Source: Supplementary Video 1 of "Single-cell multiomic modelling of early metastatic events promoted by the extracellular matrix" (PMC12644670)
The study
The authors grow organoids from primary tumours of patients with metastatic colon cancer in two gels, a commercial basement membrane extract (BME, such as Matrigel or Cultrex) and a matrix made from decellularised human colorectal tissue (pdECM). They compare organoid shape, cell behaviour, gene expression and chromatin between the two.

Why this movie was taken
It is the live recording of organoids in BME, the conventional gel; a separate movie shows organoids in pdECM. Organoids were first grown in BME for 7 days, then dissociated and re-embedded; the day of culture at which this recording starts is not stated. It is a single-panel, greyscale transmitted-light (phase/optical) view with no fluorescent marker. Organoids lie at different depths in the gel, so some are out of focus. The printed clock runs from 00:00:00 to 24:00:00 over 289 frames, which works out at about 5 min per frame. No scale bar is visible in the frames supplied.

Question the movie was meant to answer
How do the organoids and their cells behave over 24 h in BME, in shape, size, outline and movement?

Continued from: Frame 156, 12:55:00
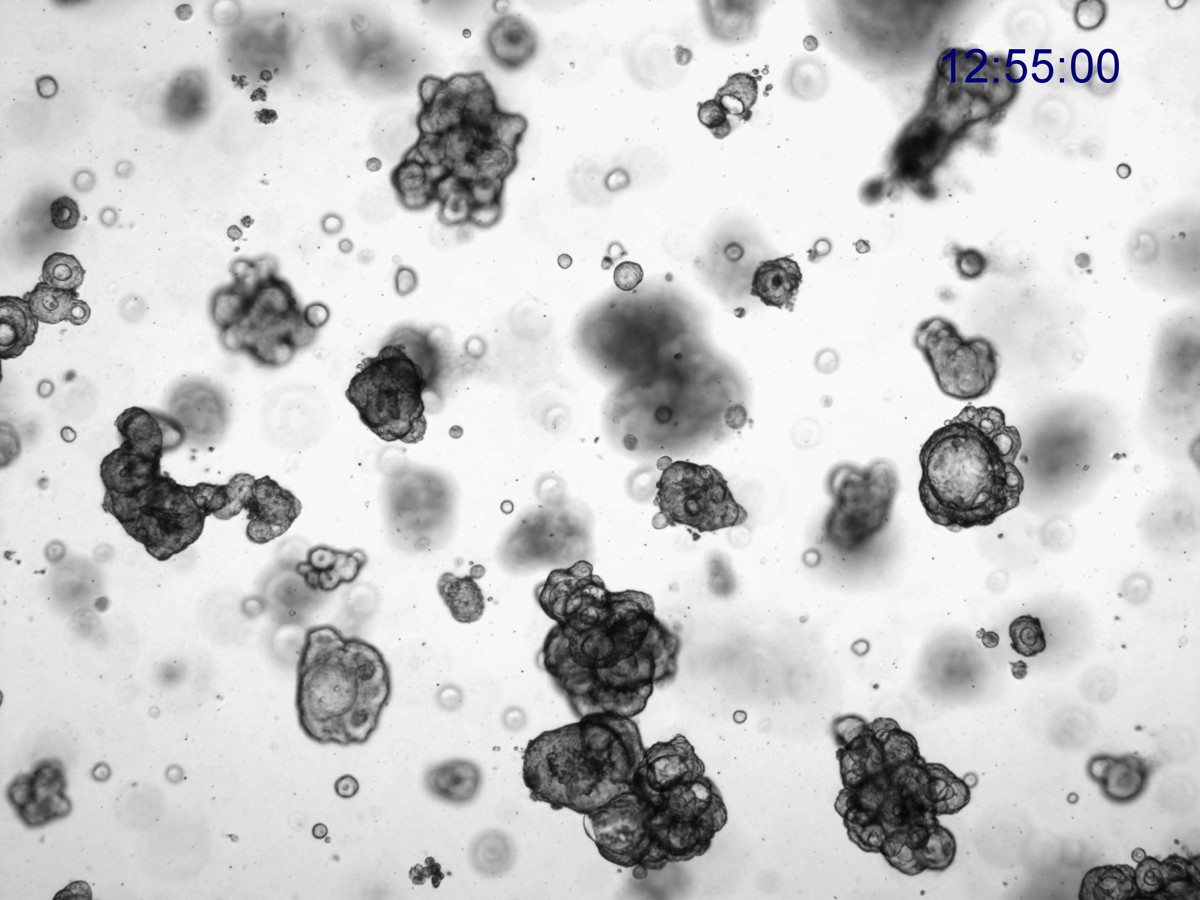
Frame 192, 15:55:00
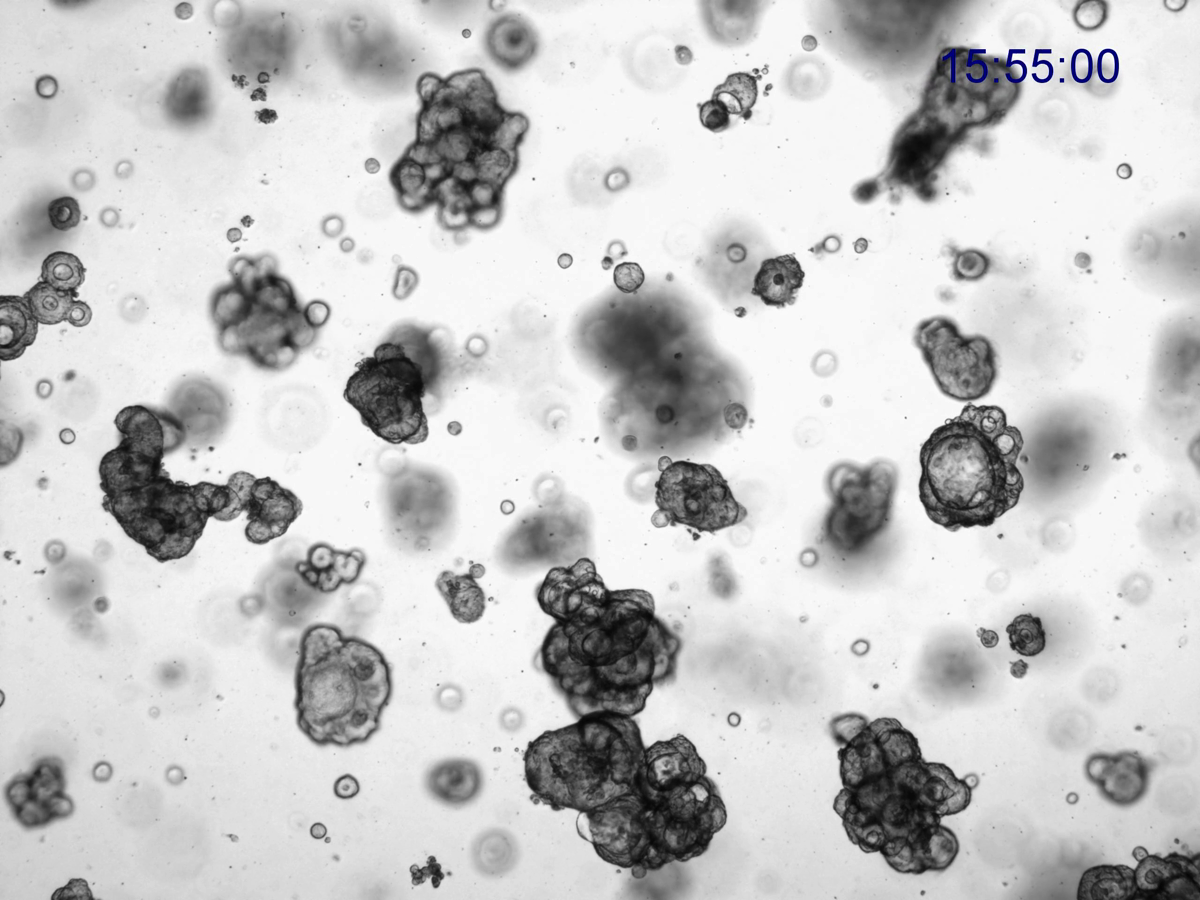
The separate bodies of the small top group continue to come together. The dark mottled body moves almost wholly across the neighbouring sphere, so the overlap looks compact and dark. That darkening is two bodies lying in line, not a lobe contracting or dying. The sphere also presses against the cavity-bearing organoid, partly hiding its cavity. Adhesion or motility could draw them together, but depth cannot be judged, so fusion is unproven.

The growing organoids continue to enlarge: the two-lobed organoid is now close to half again its area at 00:55, and the smooth pale one about a third larger. The pale-centred organoid has added area around its rim, where the lobes with vesicles enlarge, but its pale centre keeps its diameter. In the cluster touching the large smooth body, a clear vesicle bulges from an outer lobe.

The bud on the dark upper-right organoid edges slightly outward but stays tethered, which argues against rapid shedding. The free body between the upper and left lobed clusters becomes triangular, and the small oval organoid left of the central lobed cluster becomes creased. Changing cortical tension or rotation could explain both; neither resolves as division or invasion.

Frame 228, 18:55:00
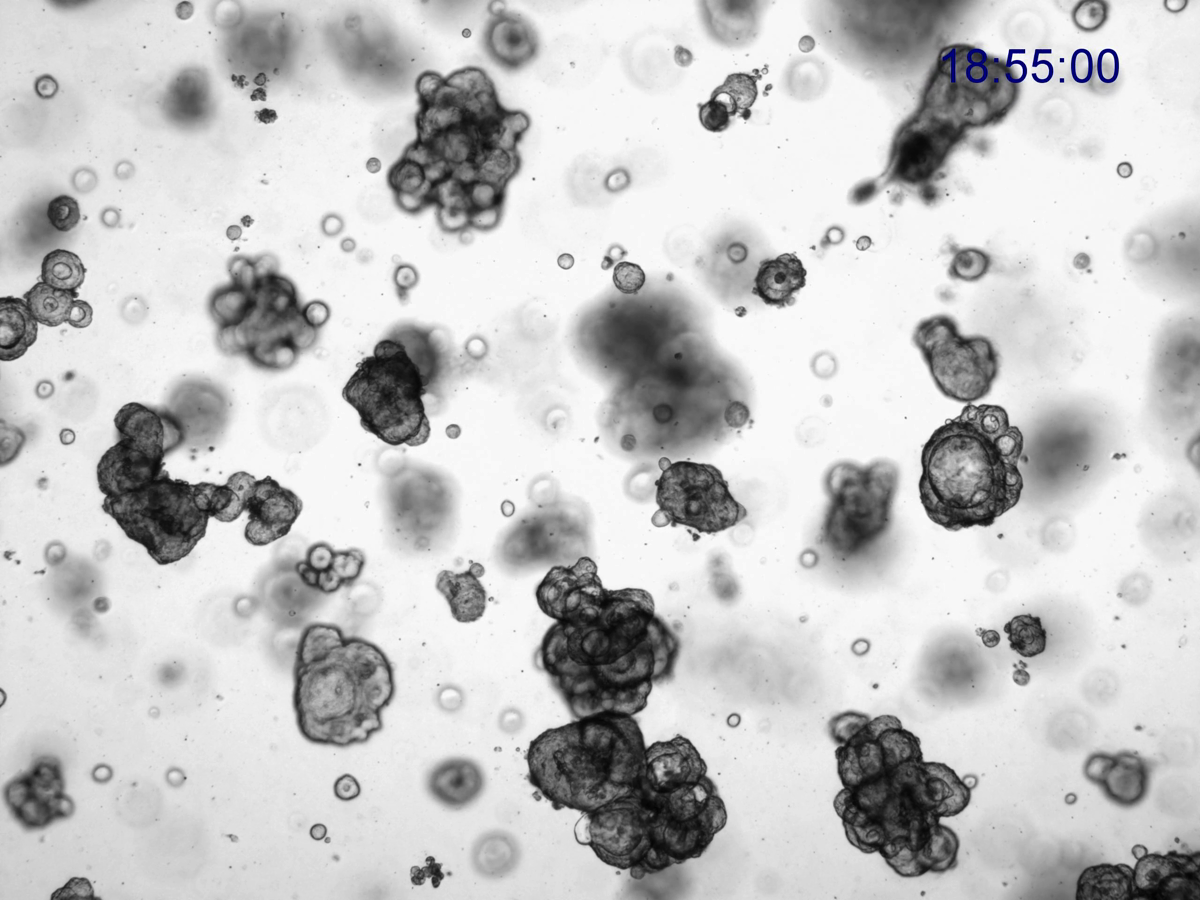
The cells continue to enlarge and reshape their organoids. The smooth pale organoid is now over 40% larger in area than at 00:55 and the two-lobed organoid about half again, while the pale-centred organoid has stopped enlarging. Growth is therefore uneven between neighbours in the same gel.

The bud on the dark upper-right organoid lengthens and stays on a thin, stretched neck, while the flank behind it becomes narrower and smoother. Contraction of the parent end against a bud held by the gel could draw out such a tether. Shedding of dying material remains possible, and no cell visibly travels away.

In the small group near the top, the mottled body and the sphere now overlap almost completely and stay together against the larger organoid. Its cavity remains open but is partly covered, so its true size cannot be judged.

The free triangular body becomes round with a small dark piece attached below; blebbing, unequal division or a turning pair could explain this. The small body near the lower right edge separates further into clear lobes, while the dark side-notched organoid smooths and keeps a rounded lobe at its top, probably through shifting cell-cell tension and local growth.

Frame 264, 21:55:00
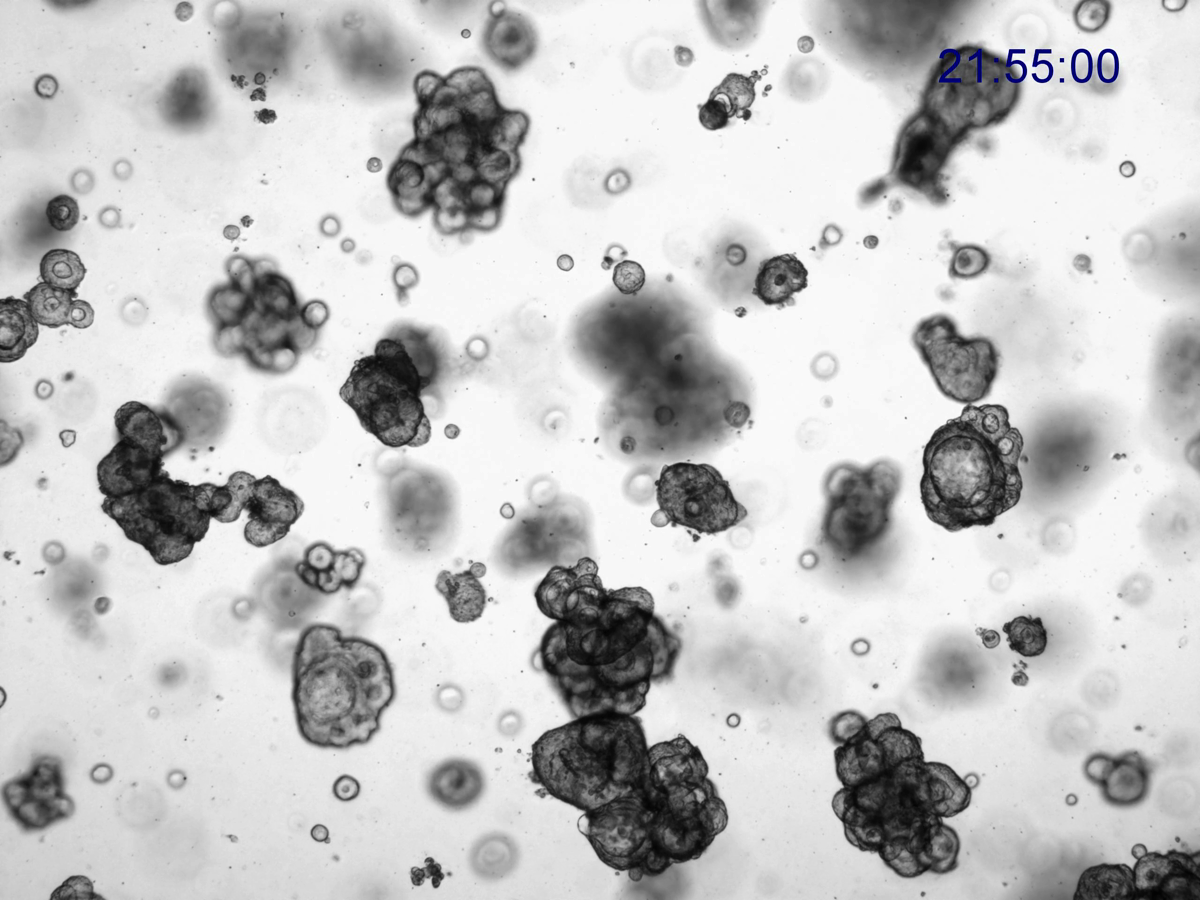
The cells keep enlarging some organoids while cavities in others shrink. The smooth pale, two-lobed and upper lobed organoids each gain a few per cent more area, leaving them 40 to 50% larger than at 00:55; the pale-centred organoid does not grow. The bud on the dark upper-right organoid stays close throughout, ending slightly nearer the parent and more elongated, on a shorter, less distinct neck, while the parent end broadens. Tension in the remaining link is probably holding or drawing it back, which argues against escape, though poor focus cannot separate living from dying cells.

In the cluster touching the large smooth body, several lobes lose their clear, rounded interiors and become darker and more creased, the bright cavity narrows to a small remnant, and the clear vesicle on an outer lobe mostly retracts. The smooth body turns wedge-shaped. Contraction, fluid loss or turning could each explain this. In the small top group, the cavity is also narrowing to a crescent beside the overlapping bodies.

By contrast, the small lobe at the upper edge of the lower-right cluster rounds into a distinct sphere. The two-lobed organoid keeps its neck and the free round body its small attached piece, giving no new evidence of division.

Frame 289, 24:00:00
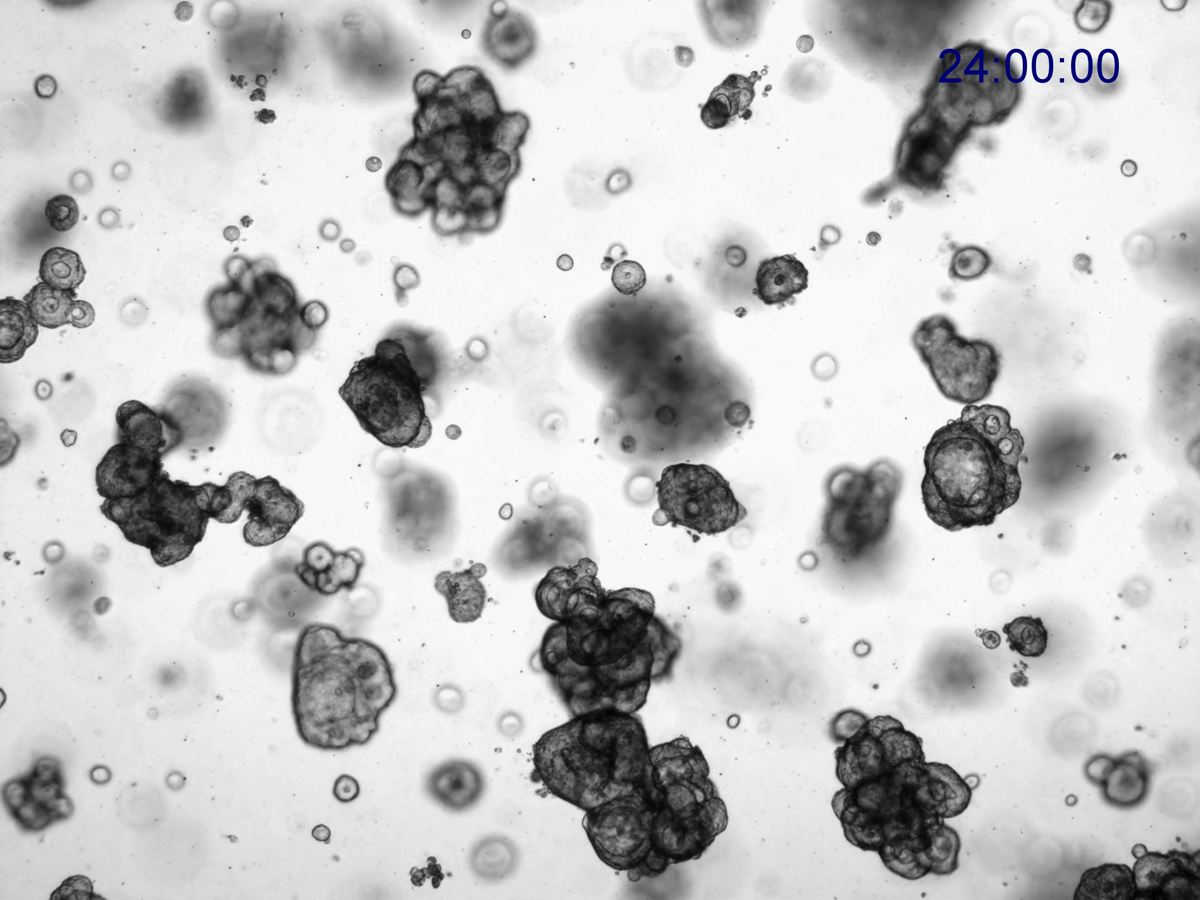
The cells keep adjusting lobes and cavities to the end, and none visibly leaves its organoid. The dark upper-right organoid draws in the extra point beside its bud, mostly within the first hour, and its end becomes smoother while the bud stays close. Reversible contraction is likely, and the day ends without clear escape, although the bud's viability remains unresolved.

In the small group near the top, the cavity narrows to a slim crescent beside the overlapping dark bodies. From about 22:35 the larger organoid beside them gains internal creases and two dark granular patches, which persist. Its cells may be contracting, folding inward or dying; no marker distinguishes these. The smooth pale organoid enlarges only slightly more while part of its rounded inner profile fades, so its interior can change with little change in outline.

Over 24 hours, cohesive cells in BME both grew and remodelled in place. The two-lobed and smooth pale organoids end about half again as large in area as at 00:55 and the lower-right cluster about a third larger, while some smaller organoids gained only a tenth to a fifth. Division probably contributed, but cells packed inside the organoids cannot be counted here.

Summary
Cohesive colon cancer cells form lobed, smooth or cystic organoids. In other epithelia, adhesion, actomyosin tension, division and fluid transport set such shapes. For the first hour the organoids mostly held their form. After that many grew steadily: between 00:55 and 24:00 the two-lobed and smooth pale organoids gained about half in projected area, the lower-right cluster about a third, and some smaller organoids only a tenth to a fifth. The pale-centred organoid enlarged mainly at its lobed rim and stopped in the last third of the day. Dead fragments did not enlarge, so a change of scale does not explain this, though focus affects exact values.

Cavities present at 00:00 swelled over the first hours. One collapsed between 06:35 and 06:40 and partly refilled; others shrank gradually. A bud formed on the dark upper-right organoid around 10:55 and stayed close until 24:00.

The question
The movie answers this partly. In BME, organoids stay largely in place, many enlarge, and outlines range from smooth to lobed with no uniform rounding. Comparing 00:55 with 24:00 shows the growth, and 06:35 with 06:40 the cavity collapse. The paper's separate seven-day BME series also shows organoids enlarging and adding rounded lobes. Movement is mainly local reshaping, although the small top group draws together and one free body drifts about its own diameter in a day. No in-focus organoid shows clear invasive strands, but blurred organoids and the upper-right bud cannot be judged. Without labels, division, swelling and death remain unresolved, and this movie alone cannot show whether BME causes the behaviour.

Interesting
1. Three separate bodies near the top converge. The dark mottled one reaches the neighbouring sphere by 09:55 and overlaps it by 15:55, and all three form one compact group at 24:00. In chick intestinal organoids in Matrigel, colliding organoids fuse, and a ROCK inhibitor prevents fusion (PMC6514079). Confidence is high for convergence and low to moderate for fusion, because overlap in depth could mimic joining. Mix two differently labelled populations and image in 3D, with and without ROCK inhibition.

2. A nearly round organoid near the lower right edge gains one bulge by 09:55 and distinct knobs by 15:55, which persist. This could be budding by local division, or attachment of neighbours. Confidence is high for the shape, low for the cause. Use nuclear and membrane reporters with a division marker.

3. The top group's cavity swells nearly fourfold in area from 00:55 to 03:55, loses about nine tenths of its area within five minutes at 06:35, then reopens but stays small. An overfilled lumen probably ruptured and resealed, while the cavity in the lobed cluster shrank slowly, as by leakage or contraction. Confidence is high for the collapse and moderate for rupture, since a burst vacuole could look similar. Combine apical actin labelling and a luminal dye with CFTR or myosin inhibition.

